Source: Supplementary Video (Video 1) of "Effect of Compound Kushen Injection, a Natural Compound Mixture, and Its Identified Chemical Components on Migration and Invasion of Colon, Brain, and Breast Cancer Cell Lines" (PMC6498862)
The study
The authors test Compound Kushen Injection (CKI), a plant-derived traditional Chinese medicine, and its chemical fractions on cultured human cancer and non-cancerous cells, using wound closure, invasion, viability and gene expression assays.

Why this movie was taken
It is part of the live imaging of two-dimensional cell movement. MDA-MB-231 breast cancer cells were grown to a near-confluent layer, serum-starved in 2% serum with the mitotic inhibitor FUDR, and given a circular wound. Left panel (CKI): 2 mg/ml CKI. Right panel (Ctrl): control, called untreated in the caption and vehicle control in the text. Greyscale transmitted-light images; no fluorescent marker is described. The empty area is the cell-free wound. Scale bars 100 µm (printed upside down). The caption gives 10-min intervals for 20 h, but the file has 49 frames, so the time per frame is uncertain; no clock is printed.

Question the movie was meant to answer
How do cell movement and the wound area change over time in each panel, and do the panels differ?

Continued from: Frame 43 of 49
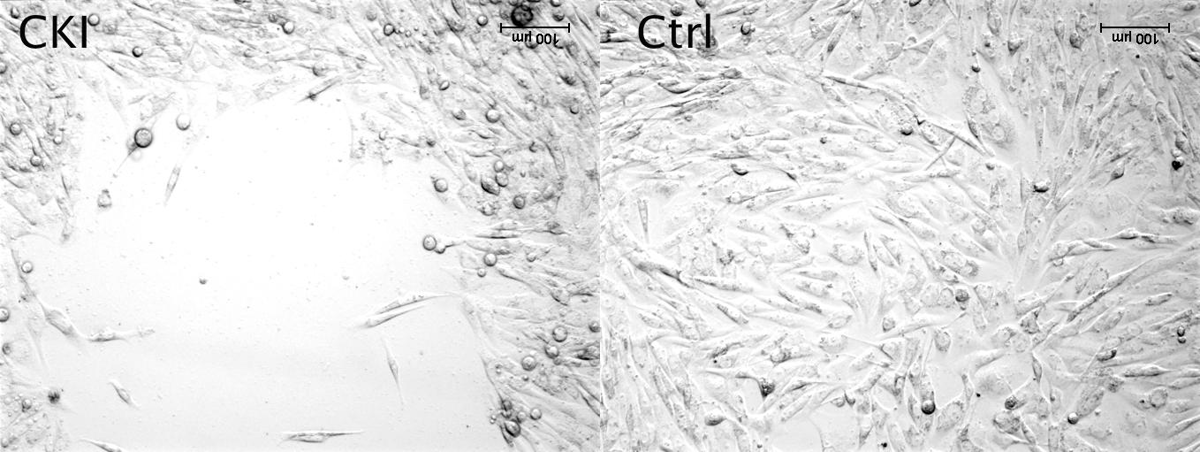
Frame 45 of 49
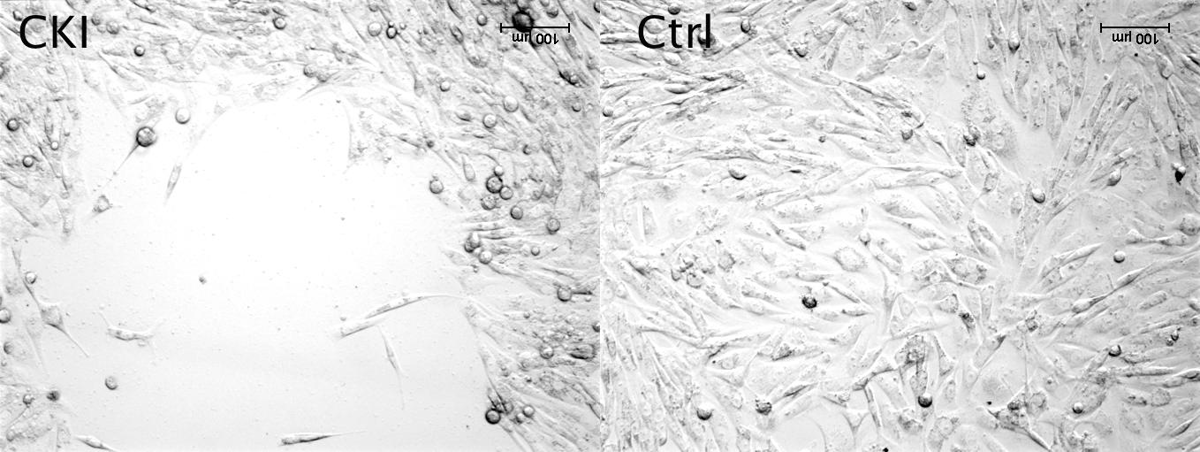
CKI-treated cells now show that single cells can still leave the margin and crawl. The leading of two right-margin spindles draws in its rear and its body moves about 40 µm farther inward, while its follower stays tied to the layer by a thin tail; rear release is therefore working in the leader. At the lower left, the bipolar cell breaks its link with the border cell and shifts roughly 35–40 µm inward as it puts out several points. Neither is followed by a stream of neighbours, so the continuous edge hardly moves. Elsewhere ground is lost. The tethered, rounded right-margin cell shifts back about 60 µm to join others at the layer edge, probably drawn in by contraction of its remaining attachment, and a small lower-left spindle stretches, then abruptly rounds. The large upper-left sphere persists with its thin process, giving no sign yet of re-spreading.

Control cells also round within their nearly filled wound: one left of the centre contracts into a dark sphere, while a previously rounded cell nearer the centre becomes irregular and narrower. Cells subdivide the lower opening without sealing it. Rounding is therefore shared; collective advance is what separates the panels.

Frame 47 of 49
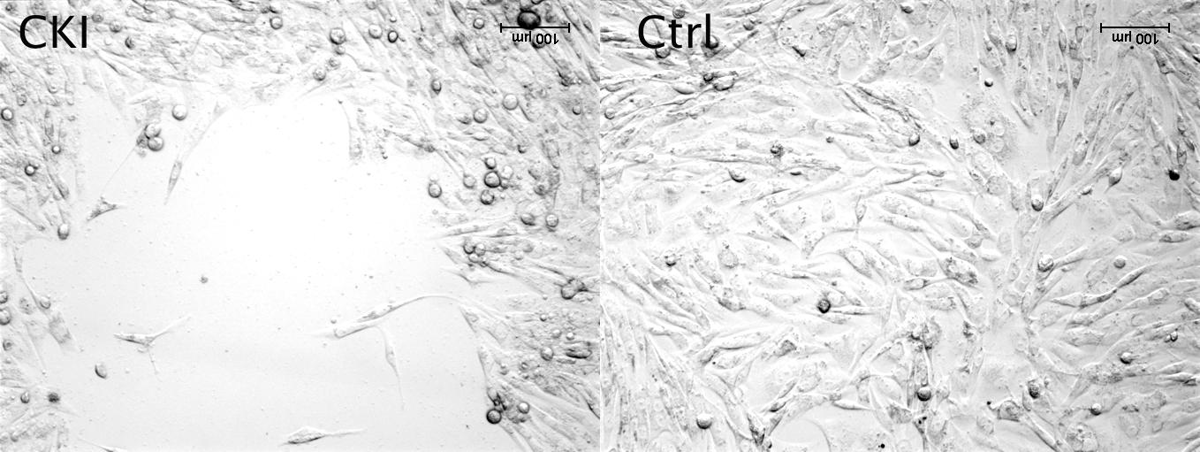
Under CKI, the large upper-left sphere breaks up into a cluster of bright lobes, then compacts into two or three smaller rounded bodies, still tethered to the small cell below. That sequence resembles the control cells that blebbed at the right margin and later re-spread, so late mitosis or reversible rounding is plausible despite FUDR. Apoptosis would look similar at this stage, as in the upper-right cell whose lobes scattered into granules, and only re-spreading would tell them apart.

The treated cells that had crawled out of the margin now slow down. The multi-pointed lower-left cell throws a thin process about 40 µm farther into the wound while its body shifts only about 10–15 µm, and the leading right-margin spindle pushes its tip forward while its body moves about 10 µm. The follower behind it is still held by its long tail. The border cell at the lower left pulls its long processes back. Protrusion continues, but it is now poorly coupled to movement of the cell body.

In the control, the dark sphere left of centre shifts roughly 20 µm without re-spreading, perhaps pushed by its neighbours. Spindles around it realign, and the small lower opening persists, so the control is still reshuffling rather than advancing.

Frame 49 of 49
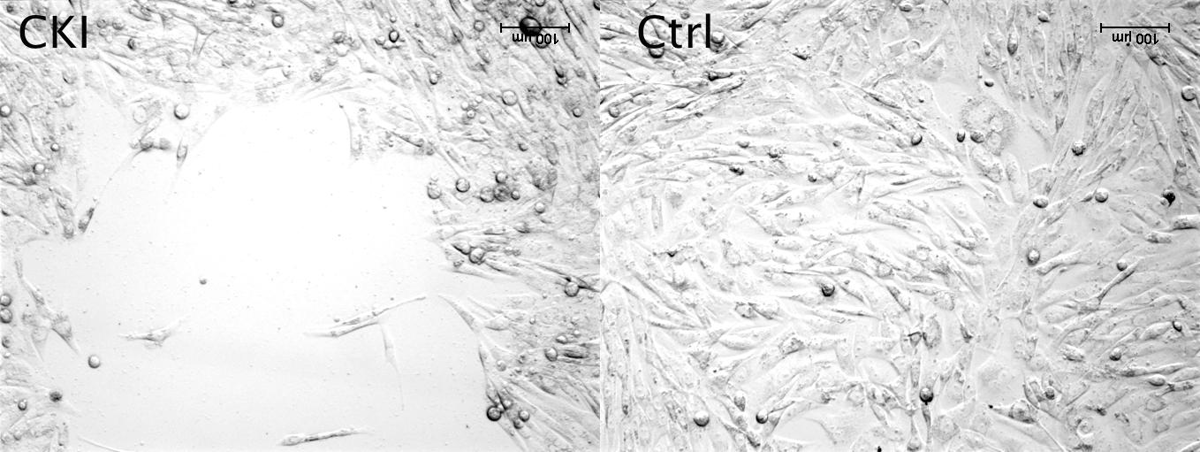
CKI-treated cells at the upper left are regaining grip. The cluster compacts into two similar smaller spheres, then spreads into flat, angular cells with short protrusions, an outcome that favours a late division or reversible rounding over apoptosis. Their daughter status remains unproven, and other rounded cells stay round. The small cell tethered below them narrows from three points into a spindle and shifts roughly 30 µm toward the left border, so it moves along the margin rather than across the wound. The lower-left cell shortens its thin process and creeps a little farther inward. The follower of the right-margin pair moves up behind the leader, by roughly 40 µm, and its long tail parts from the layer, so both spindles are now free in the wound.

Control cells keep realigning in a nearly filled wound, with small openings remaining. One right-of-centre cell becomes lobed and then a smooth sphere, while the dark sphere left of centre stays rounded.

By the end, control cells have largely occupied their wound, whereas CKI-treated cells leave theirs wide, although a few have crawled into it alone. That fits impaired collective advance, with unstable adhesion and some cell loss; no molecular cause is visible here.

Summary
MDA-MB-231 cells close a wound by crawling: border cells polarise toward free space, protrude, grip and draw in their rears, and crowding behind probably keeps them pointed forward. Control cells advanced from the start, removing about a fifth of the visible gap by frame 7, then streamed in long curved files by frame 23. They dispersed into a loose network with temporary contacts through frames 26–32, and joined across almost all of the gap by frame 35. Afterwards they mainly reshuffled, with small openings persisting to frame 49.

CKI-treated cells stayed mostly spread and active, but their edge scarcely moved until about frame 9 and then advanced slowly. Spindles reached inward and often withdrew; cells alternated between rounding and re-spreading. Late on (frames 37–49) a few single cells did crawl more than 100 µm into the wound, without neighbours following. Rounded cells collected on the layer, and at least one broke into granules and never re-spread. At frame 49 the wound was still roughly 470 µm across at mid-height, against about 670 µm at the start. Frame order is certain, but elapsed time is not: 49 frames at 10 min would span 8 h, not the stated 20 h.

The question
The movie answers the comparison clearly, but the rate and cause only partly. The two visible gaps began at similar size, near 60% of each panel. The control gap shrank steadily, to about a quarter of the panel by frame 19 and almost nothing by frame 35. The CKI gap lost about 40% of its starting area, mostly between frames 9 and 43, at roughly a third of the control's rate per frame, then levelled off. The panels therefore differ in net closure, in the direction of CKI impairing collective advance. Speeds per hour cannot be given without a reliable frame interval. The evidence is one field per condition, with each wound only partly in view and loose cells in the control gap. Weakened adhesion or toxicity could contribute: in other experiments CKI induced apoptosis in this cell line [PMC6775143] and lowered its cellular energy charge, although the line is relatively insensitive to it [PMC6345000].

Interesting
First, single CKI-treated cells can still travel. Two right-margin spindles move in tandem, the leader by roughly 130 µm in frames 37–49 with its rear freed by frame 44, and a lower-left cell breaks away at frame 44 and moves a similar distance over frames 39–49. The machinery for protrusion and rear release is therefore intact in some cells, and the deficit may lie in recruiting followers or in keeping grip. The travel is clear, the explanation a guess; tracking many cells with labelled actin and paxillin, plus traction microscopy, would test it.

Second, rounded, lobed cells have two fates. Some re-spread into apparent pairs (control, frames 26–29; CKI, frames 47–49), as after a late division despite FUDR or a transient contraction. Under CKI, one at the upper right scatters into granules (frames 34–39), probably apoptosis. The fates are visible, the causes uncertain. A histone reporter with annexin V and a caspase sensor would separate them.

Third, control cells align in curved files and leave a seam where left- and right-hand populations meet (frames 35–49). Crowding and contact guidance may orient them. The alignment is visible, the mechanism a guess; orientation mapping at different densities, with myosin inhibition, would test it.

